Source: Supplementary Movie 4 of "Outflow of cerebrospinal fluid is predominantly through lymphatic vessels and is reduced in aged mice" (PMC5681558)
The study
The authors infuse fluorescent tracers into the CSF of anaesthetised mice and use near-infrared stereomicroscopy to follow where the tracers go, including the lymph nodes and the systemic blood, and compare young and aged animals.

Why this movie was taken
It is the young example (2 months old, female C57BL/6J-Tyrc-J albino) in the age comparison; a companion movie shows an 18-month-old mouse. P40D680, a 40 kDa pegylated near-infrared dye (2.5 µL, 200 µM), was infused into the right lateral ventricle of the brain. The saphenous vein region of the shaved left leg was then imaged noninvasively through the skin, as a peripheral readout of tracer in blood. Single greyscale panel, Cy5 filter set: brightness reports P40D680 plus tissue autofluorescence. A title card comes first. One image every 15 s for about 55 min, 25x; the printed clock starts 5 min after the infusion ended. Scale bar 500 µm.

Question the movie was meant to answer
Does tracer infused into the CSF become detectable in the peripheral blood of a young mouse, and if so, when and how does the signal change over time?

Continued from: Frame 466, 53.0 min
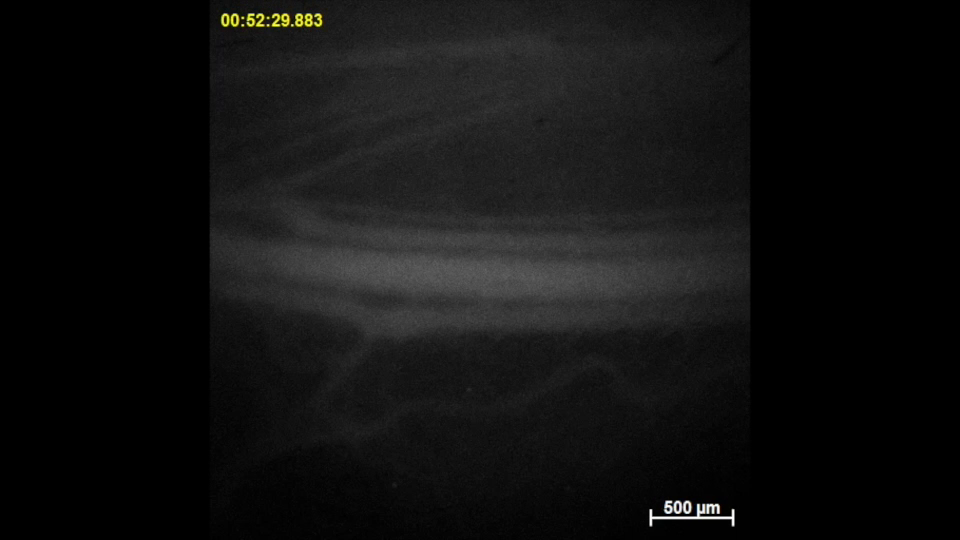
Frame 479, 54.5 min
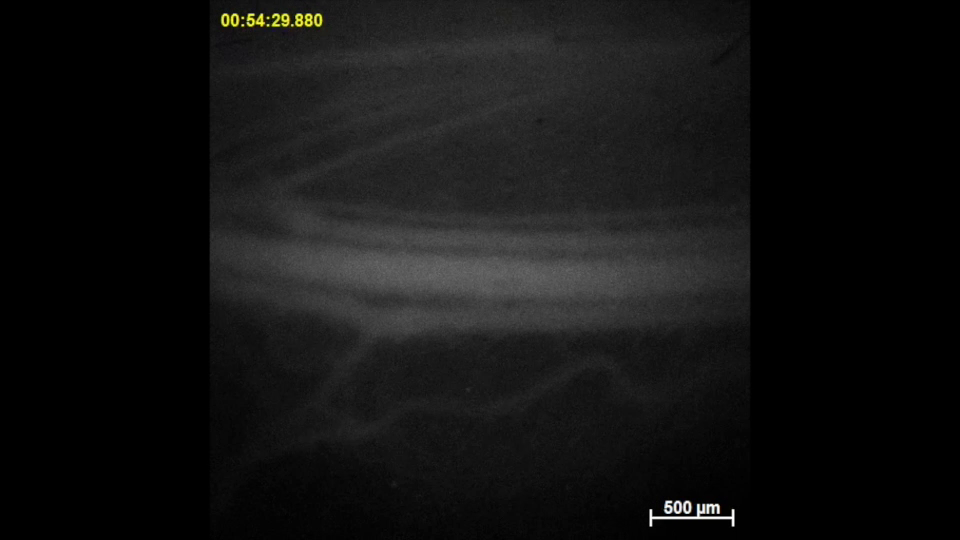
P40D680 is still climbing in this young mouse's blood at 59.5 min after infusion (54.5 min on the printed clock), close to the end of the recording. Over these two minutes the central vessel brightens by about a tenth, and its companions and the winding side vessel rise with it along the same courses. The gain is far larger than the flicker between neighbouring images, and its rate is close to that of the previous few minutes. Plasma therefore has not begun to level off within the hour: entry from CSF outflow still exceeds loss through the kidneys and tissue uptake.

The vessels still stand out from darker tissue, as expected if most of the tracer stays in plasma. For the age comparison, the useful measures are the lag of about 27 min and the slope of the later rise. An older mouse with slower CSF outflow would probably show a longer lag, a shallower slope or both, though slower clearance from blood could partly offset the difference.

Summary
Cerebrospinal fluid (CSF) carries P40D680 from the ventricle toward outlets in the head, and any tracer that reaches the great veins is spread by the heart to the whole body within seconds. The leg vessels therefore report plasma tracer far from the infusion site. When imaging began, 5 min after infusion, this young mouse's leg showed no vessel, and none appeared through 20 min on the printed clock while tissue autofluorescence faded. A faint band began to rise at about 22 to 23 min, or 27 to 28 min after infusion, and was clear by 30 min. By 40 min a broad vessel, probably the saphenous vein, its parallel companions, a side branch and a winding small vessel were distinct. They brightened together, faster as the hour went on, and were still climbing at 54.5 min. Tracer entry into plasma thus exceeded loss throughout the visible rise. The vessels stayed brighter than the tissue around them, which fits a 40 kDa PEG held mostly in plasma.

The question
Yes: tracer infused into the CSF became detectable in this young mouse's peripheral blood. The movie answers this clearly for one animal. The leg showed no vessel at clock 0, the vessel signal began at about 22 to 23 min (27 to 28 min after infusion), it was unmistakable by 30 min, and a branching network was bright at 54.5 min. The signal rose without a step, peak or plateau, and gained about a tenth in the last two minutes alone. The onset dates a detection threshold, not the first molecules to arrive. The delay fits lymphatic delivery, but slow transit within the CSF could also cause it. Companion movies of other mice favour the lymphatic order: tracer shows in a neck lymph node at about 8 min on its clock, well before this leg signal, while the posterior facial vein stays dark. The leg movie alone cannot identify the exit route, and one young mouse cannot establish an age effect, although the aged companion's vessels gained only about a third as much, if the two are displayed alike.

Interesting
First, the rise looks delayed and then accelerating. A detection threshold alone is unlikely to explain this, because the vessel signal at onset was only about 1% of its level at the end; a steady rise from the end of infusion would have crossed that within about a minute. A true lag, or delivery that keeps speeding up, fits better, though a non-linear display could exaggerate the curve. Comparing raw vessel-minus-tissue intensity with a slow intravenous infusion of known rate would test this; imaging cervical nodes simultaneously would test a relay.

Second, narrow darker strips persist between the bright parallel vessels. They could be unlabelled vessel walls and connective tissue, or the saphenous nerve, whose perineurium would exclude tracer. The strips are clear, but their identity is a guess; a nerve reporter line with an intravenous dye would test it.

Third, the tissue around the vessels brightens too, gaining roughly a quarter to a third as much as the central vessel late in the movie. Scatter and skin capillaries probably explain most of it, but slow leakage is possible. The winding vessel rises roughly in proportion to the central one from about 36 min, so it is probably a small blood vessel and not a lymphatic taking up leaked tracer. Prox1 reporter mice, a larger intravascular dye and a late saline flush of the blood could distinguish these.

